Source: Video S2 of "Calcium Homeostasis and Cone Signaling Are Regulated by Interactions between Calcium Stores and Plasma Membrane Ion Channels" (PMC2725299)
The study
The authors use calcium imaging and electrophysiology on cones of larval tiger salamander (Ambystoma tigrinum) to ask how calcium enters these cells, and whether the filling state of the internal (ER) calcium stores matters for entry and for signalling.

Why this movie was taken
It maps calcium across one living, isolated large single cone, loaded with the calcium dye Fura-2. Isolated cones keep the ellipsoid, cell body and synaptic terminal but usually lack the outer segment. The stores are depleted in calcium-free saline with thapsigargin, which blocks the ER calcium pump; calcium-containing saline (2 mM in the usual protocol) is then returned. A companion movie shows depolarization with 20 mM KCl. Colour shows the Fura-2 340/380 nm ratio on the bar at left (0 to 2; magenta/blue low, red high); a higher ratio means more free calcium. Single panel, widefield fluorescence. The paper generally imaged at 0.5-4 Hz; this movie's frame interval, scale and exact moment of solution change are not given.

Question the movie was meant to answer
Does calcium change in the cone after store depletion, and if so where, when and how fast?

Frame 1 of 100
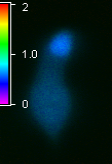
This isolated cone is resting at low free calcium throughout, with only a small step between its two ends. Fura-2 reads about 0.65 across the broad region and neck and about 0.6 in the compact, strongly fluorescent end, on the 0-2 scale. That compact end is probably the ellipsoid, whose packed mitochondria tend to accumulate dye. Its brightness most likely reflects more Fura-2, since its ratio is, if anything, lower than elsewhere. The broad region beyond the neck would then be the cell body, tapering toward the synaptic terminal. Shape alone does not settle the polarity, but in the companion KCl movie a similar-looking cone fills from the tapered end first, as its L-type-rich terminal should.

In an intact retina, darkness keeps a cone depolarized, so L-type channels admit calcium and sustain glutamate release, while pumps and exchangers extrude it. The ER takes up calcium through SERCA and releases it through its own channels. Thapsigargin blocks SERCA, so calcium leaking from the ER is not recaptured, and calcium-free saline prevents replacement. In many other cells, an emptied ER makes STIM proteins open store-operated channels in the plasma membrane; returning external calcium tests for such entry here.

The low ratio fits a cell with depleted stores and no external calcium: the cell body in the companion movie never reads below about 0.85. Differences in dye loading or between cells could also explain that. Fura-2 reports mainly cytosolic calcium, so this frame cannot show how full the ER is.

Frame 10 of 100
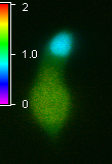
Calcium is now flooding the cone's cytosol, most strongly in the cell body. Fura-2 there barely moves at first, starts climbing around frame 4, and rises in every later frame to about 1.4. The ellipsoid follows the same course but reaches only about 0.8-0.9, so a gradient has opened across the neck. The rise spreads through the cell body with no visible wave or starting point, which suits entry over much of its membrane, although widefield blur would hide a thin shell of calcium beneath it.

The likeliest cause is calcium returning to the bath and entering through store-operated channels, with blocked SERCA unable to sequester it. L-type channels could contribute, and thapsigargin-driven release in calcium-free saline is not excluded, since the solution change is unmarked.

The smaller ellipsoid response supports the proposed polarity. It may reflect fewer entry channels, mitochondrial uptake, or dye trapped in mitochondria that under-reports cytosolic calcium.

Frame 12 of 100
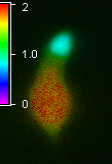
Calcium entry is still outrunning removal in the cone. Over two frames the cell body's Fura-2 ratio climbs from about 1.3-1.4 to roughly 1.7-1.9, with no slowing. Plasma membrane calcium pumps are probably extruding calcium, but with SERCA blocked the ER cannot help buffer the load. A climb this large and sustained fits influx better than leak from a depleted ER, although the unmarked solution change leaves that unproven.

The neck and tapered end also rise but stay below the middle of the cell body. If the taper is the synaptic terminal, where cone L-type channels are known to concentrate, calcium is not visibly spreading from there. That favours entry across the cell body membrane, though background light could lower the ratio in thin regions. The ellipsoid reaches only about 0.9, so the gradient across the neck has widened.

The speckle in the cell body is probably ratio noise rather than local calcium puffs. Because the ratio is nearing the top of the scale, further rises may be hidden.

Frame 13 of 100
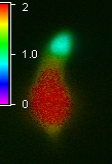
Calcium entry into the cone still exceeds clearance, and in one frame most of the cell body reaches the top of the Fura-2 scale, from about 1.7-1.9 to near 2. Fura-2 becomes less responsive as it fills with calcium, so a ratio still climbing here implies that free calcium is rising at least as steeply. From now on, a steady reading in the cell body could hide further rise.

The neck and tapered end follow, at roughly 1.6-1.7, while the ellipsoid edges up only to about 0.9-1.0. Calcium should diffuse across a few micrometres within seconds, so this persistent step suggests that something holds the ellipsoid reading down. Packed mitochondria taking up calcium are a plausible barrier, as reported in other photoreceptors, but dye trapped inside them could give the same picture.

The cell body's lower-reading margin does not argue against membrane entry, because thin edges mix with background light.

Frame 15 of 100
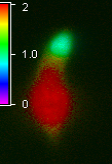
Calcium is still accumulating in the cone, and no clearance mechanism has visibly caught up. The cell body's middle now sits at the top of the Fura-2 scale, so its true level and rate can no longer be read. Frame 13 was still on the approach, with many points below the ceiling; their near disappearance reflects clipping and does not show that calcium has become uniform.

The best evidence for a continuing rise comes from regions still on scale. The shoulder reaches the ceiling at frame 14, the neck climbs from about 1.7 to 1.8, and the taper rises more modestly, from 1.6 to 1.7. The shoulder joins the middle late, probably because it started lower, so this need not be a calcium wave travelling outward.

The ellipsoid climbs from about 0.92 to 1.0. Its mitochondria, if they are buffering calcium, therefore slow the rise without abolishing it. Calcium diffusing through the neck, local entry, or blurred light from the cell body could each contribute.

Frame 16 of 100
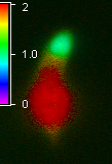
The cone is still gaining calcium, but the visible change over this one frame is small and is confined to regions that remain on scale. In the cell body, the last scattered sub-ceiling readings thin out, and the clipped zone widens by under a tenth toward its margins. With the middle unreadable, a continuing rise and a balance between entry and extrusion would look alike there.

The ellipsoid is the more useful gauge: its Fura-2 ratio edges up from 1.00 to 1.03, a small step but clear of its noise and in line with its climb since frame 10. The neck, still just on scale at about 1.9, rises with it. The ellipsoid's core reads lower than its rim, about 1.0 against 1.1. That could reflect packed mitochondria surrounded by a thin layer of higher-calcium cytosol, whether they take calcium up or hold trapped dye. However, stray light, which pulls the cell body's rim down, could equally pull this one up, so the pattern does not show calcium entering through the ellipsoid membrane.

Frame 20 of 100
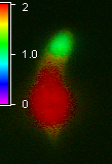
Calcium is still rising in the ellipsoid, while the cell body stops gaining at about frame 17. Fura-2 in the ellipsoid climbs in steady steps from about 1.03 to 1.16, well clear of noise, and its core rises along with its rim. Stray light at the edge therefore cannot be the whole explanation. Calcium diffusing through the neck or entering locally could be gradually outpacing mitochondrial buffering. If much of the dye is trapped inside mitochondria, the same rise would instead report calcium accumulating in their matrix.

The cell body's middle remains clipped, but the clipped zone is widest at frame 17 and then shrinks by about 7%, with more sub-ceiling readings along the shoulder. The neck, still on scale, levels off at 1.91 and slips to 1.89. This could mean that extrusion is beginning to match entry, perhaps through plasma membrane pumps and calcium-dependent slowing of the entry channels. Fluorescence also dims slightly, which makes the ratio noisier, and the neck's step is small, so the rise has clearly ended but a decline is only suggested.

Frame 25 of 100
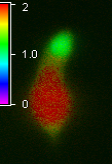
Calcium clearance has now overtaken entry in the cell body, so its load is beginning to fall. Sub-ceiling Fura-2 readings appear first along the margins and shoulder, then spread through the middle, becoming dense by the last two frames. Noise alone could scatter readings near the ceiling, but regions that stay on scale fall too: the neck from about 1.9 to 1.7 and the taper from 1.7 to 1.5. This confirms the decline that frame 20 only suggested. The margins lead probably because they peaked lower, so this need not be a wave of clearance.

With SERCA presumably still blocked, plasma membrane calcium pumps are the likeliest route out, helped by mitochondrial uptake; in salamander cones, blocking those pumps prolongs calcium signals (PMC4600400). Entry must also have weakened relative to removal, through calcium-dependent channel inactivation or withdrawal of external calcium; the unmarked solution change cannot separate these.

The ellipsoid does not share the fall: it creeps up to about 1.2 by frame 22 and holds there. Its signal is therefore not simply blurred light from the cell body, and fits mitochondria retaining calcium or slow equilibration across the neck.

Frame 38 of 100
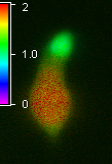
The cone is clearing calcium only slowly, and entry probably still offsets much of the removal. In the cell body, Fura-2 drops fastest up to about frame 29, then drifts with some flicker to roughly 1.7-1.8. The neck, shoulder and taper also fall, so the decline is real and spans the cell body rather than starting from one end. The earlier climb from rest to the ceiling took only about ten frames, whereas most of the load remains after thirteen more.

A slowing decline at this height fits plasma membrane extrusion approaching balance with a reduced but persistent influx, making calcium withdrawal, raised at frame 25, less likely. Slow extrusion without SERCA, or calcium returning from mitochondria, could also prolong it. Near saturation, however, a small ratio drop can hide a larger fall in free calcium.

The ellipsoid slips at most slightly, to about 1.1-1.2, so its calcium is no longer accumulating visibly. The step across the neck narrows mainly because the cell body is falling.

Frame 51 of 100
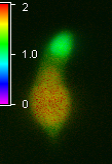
The cone holds most of its calcium load for a long stretch, then shows a small further loss from the cell body. Fura-2 there hovers near 1.8 until about frame 45, slips to about 1.75 by frame 49, and drops to roughly 1.7 in the current frame. That last step is larger than most of the earlier flicker, and the neck and taper are lower too, at about 1.4-1.5, but one frame cannot show that clearance has sped up.

The near-plateau strengthens the view that persistent entry almost balances extrusion, probably by plasma membrane pumps. The slow sag could reflect gradual inactivation of the entry channels or pumps gaining ground. Mitochondria handing calcium back to the cytosol could also slow the fall.

The ellipsoid stays flat at about 1.15, so the small dip suggested at frame 38 has not continued. Its calcium, or that of dye trapped in its mitochondria, is being held while the cell body empties, and the step across the neck keeps shrinking from the cell body side.

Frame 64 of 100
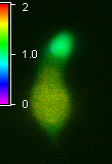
Net calcium removal resumes in the cone and then stops at a lower level, so the near-balance between entry and extrusion has been reset. Fura-2 in the cell body slides from about 1.7 to 1.45 by frame 61, pausing briefly near 1.6 around frames 54-56, and ends at about 1.5. The neck and taper decline in parallel, to about 1.3, with no clearing front, as expected if pumps act over much of the membrane.

This stretch falls several times faster per frame than the preceding plateau, although the calcium load is lower. Pumps alone, working on a smaller load, should slow down, so entry has probably weakened, through gradual channel inactivation or an unmarked solution change. Clearance may look quicker partly because Fura-2 is leaving saturation, where equal ratio drops represent smaller calcium losses.

The ellipsoid now yields too, drifting from about 1.14 to 1.06, a small but consistent fall. It fits mitochondria releasing calcium gradually, or trapped dye reporting matrix calcium, with some blurred light from the cell body possible. Still far above rest, the cell body suggests some entry continues or extrusion remains slow without SERCA.

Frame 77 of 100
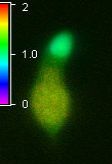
The cone makes no net calcium loss over this stretch, but it passes through one real-looking transient rise. Fura-2 in the cell body climbs from about 1.5 at frame 66 to 1.6 at frame 67, stays up for four frames with a peak of 1.64 at frame 70, and is back near 1.5 by frame 72-73. The neck and taper rise and fall with it. The ellipsoid moves at the same time but only half as much, by about 5% against 11%, and the stray light around the cell barely moves, so a uniform shift in excitation does not fit easily.

A brief excess of entry over extrusion is therefore plausible, through store-operated channels, a passing depolarization that opens L-type channels, or an uneven bath. A release from mitochondria would do the same, while the empty ER is a poor source. A non-uniform optical disturbance is not excluded.

Afterwards the cell body sits at about 1.5 and the ellipsoid at about 1.04. Entry and extrusion again appear nearly balanced, probably with a smaller residual influx matched by plasma membrane pumps while SERCA-dependent uptake stays blocked.

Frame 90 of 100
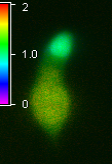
The cone is holding its lower calcium plateau, with almost no net gain or loss. Fura-2 in the cell body stays near 1.5 from frame 78 to 90, and the neck and taper stay below it at about 1.3. The ellipsoid remains at about 1.03-1.05, so the step across the neck persists.

The long hold strengthens the case for a small residual influx nearly matched by plasma membrane extrusion. If store-operated channels carry that influx, SERCA block would keep the ER empty and the entry signal switched on, so calcium would settle well above its starting level of about 0.65. Very slow extrusion with little entry would look similar, although the faster fall over frames 51-61, at ratios only slightly higher, shows that the cell could clear calcium sooner than this. Only removing external calcium or blocking the channels would separate the two.

A slight uptick in the cell body at frame 81 is gone by frame 82. It is much smaller and shorter than the rise around frame 70 and looks like flicker.

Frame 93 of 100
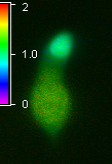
The cone is losing calcium again, so the long balance between entry and extrusion appears to be tipping toward removal. Fura-2 in the cell body falls in each successive frame, from about 1.47 to 1.35, and the neck and taper drop with it to roughly 1.2. The fall is spread through the cell body with no clearing front, as expected for pumps acting over much of its membrane.

A drop this quick after such a flat stretch suggests that entry has weakened, through channel closure or an unmarked withdrawal of external calcium. If it lasts, it weakens frame 90's alternative of very slow extrusion with little entry, because the pumps can evidently clear calcium faster than the plateau implied. However, the passing rise around frame 70 was of similar size, so three frames cannot settle this.

The ellipsoid slips only from about 1.03 to 1.0, a far smaller change in proportion. That argues against a uniform shift in excitation and fits slower unloading of its mitochondria or trapped dye.

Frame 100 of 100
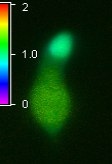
The cone ends the movie still carrying much of its calcium load, at a lower balance between entry and extrusion than before. Fura-2 in the cell body stops falling after frame 93 and holds at about 1.35-1.37 through frame 99, without returning to the 1.5 of the earlier plateau. Frame 93's loss was therefore a lasting step down, like the one over frames 51-61, and not a passing dip. The cell body then drops to 1.30 in the last frame, its lowest reading since the peak, and the neck drops with it, but one frame cannot establish renewed clearance.

Repeated steps of this kind suggest that pumps can still remove calcium and that continuing entry sets the level at which removal stalls. Channels closing in stages or unmarked changes in the bath could each lower it.

The ellipsoid ends at about 1.0, having given back roughly a third of its rise. Its mitochondria, or dye trapped in them, have therefore unloaded slowly, though far less than the cell body.

Both regions finish far above their start of about 0.6. A fast load, then slow and incomplete recovery, fits store-operated entry that weakens but persists while SERCA is blocked. Without a marked solution change or channel blocker, that route remains an inference.

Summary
A cone balances calcium entry through its plasma membrane against extrusion by pumps and exchangers, with the ER and mitochondria as buffers. Here thapsigargin should have disabled ER uptake through SERCA. At frame 1 the cone rests at low calcium, with Fura-2 at about 0.65 in the cell body and 0.6 in the probable ellipsoid. From about frame 4 calcium floods the cell body, which reaches the top of the scale near frame 13 and is clipped until about frame 23, so its true peak is unknown; the clipped zone is widest at frame 17. The ellipsoid rises more slowly and less, to about 1.2 by frames 22-25. The cell body then falls in stages: to about 1.8 by frame 29, to 1.45 over frames 51-61, and, after a transient rise to 1.6 around frames 67-71 and a plateau near 1.5, to about 1.36 from frame 93. It reads 1.3 in the last frame. The ellipsoid drifts down to about 1.0. Persistent entry nearly matched by extrusion probably explains this incomplete recovery, although slow extrusion with little entry could contribute.

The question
Partly answered. Calcium clearly changes: it rises throughout the imaged cone, beginning in all regions together, most in the cell body and much less in the ellipsoid (frames 1, 10 and 15). The cell body climbs from rest to the ceiling in about ten frames (4-13). That would be roughly 2-20 s at the paper's usual rates, but this movie's interval is not given. Decline is clear by frame 25 and still incomplete at frame 100. In the companion KCl movie a similar-looking cone falls from the ceiling to about 1.0 in some ten frames, so this slow recovery is not how such a cone must behave, although neither frame interval nor wash is marked. The timing and spread fit store-operated entry when calcium returns. However, the solution change is unmarked, no blocker or undepleted control is shown, and L-type entry is not excluded. A control matters: in zebrafish cone slices, calcium return after calcium-free saline is itself used to load the cell body (PMC7206026). Clipping hides the peak, and dye trapped in mitochondria could lower the ellipsoid's apparent response.

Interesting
1. The ellipsoid responds less, holds near 1.2 at frame 25 as the cell body starts falling, and gives back only about a third of its rise. It also stays low, near 0.9, in the companion KCl movie, so the weak response is not special to store-dependent entry. Mitochondria may buffer calcium, or trapped dye may report their matrix. The difference in reading is certain; its cause is not. Test with a matrix-targeted calcium sensor, a mitochondrial uniporter blocker, and digitonin to release cytosolic dye.

2. The cell body's decline is stepped: near-plateaus at frames 29-50 and 74-90, each followed by a faster fall, with a transient rise at frames 67-71. Faster falls at lower loads suggest that entry weakens in stages, as channels inactivate or the bath changes. I am confident of the pattern and unsure of its cause. Test with marked solutions, manganese quench to follow entry, and a low-affinity dye.

3. The rise does not start at the tapered end, the probable synaptic terminal, where L-type channels concentrate. The companion KCl movie does show the tapered end leading under similar imaging, so blur alone need not hide such a start. Entry may therefore occur mainly across the cell body membrane. Confidence is moderate, because thin edges could still hide local entry and the two movies may differ in frame rate. Test with fast confocal imaging, focal calcium application, and L-type and store-operated channel blockers.

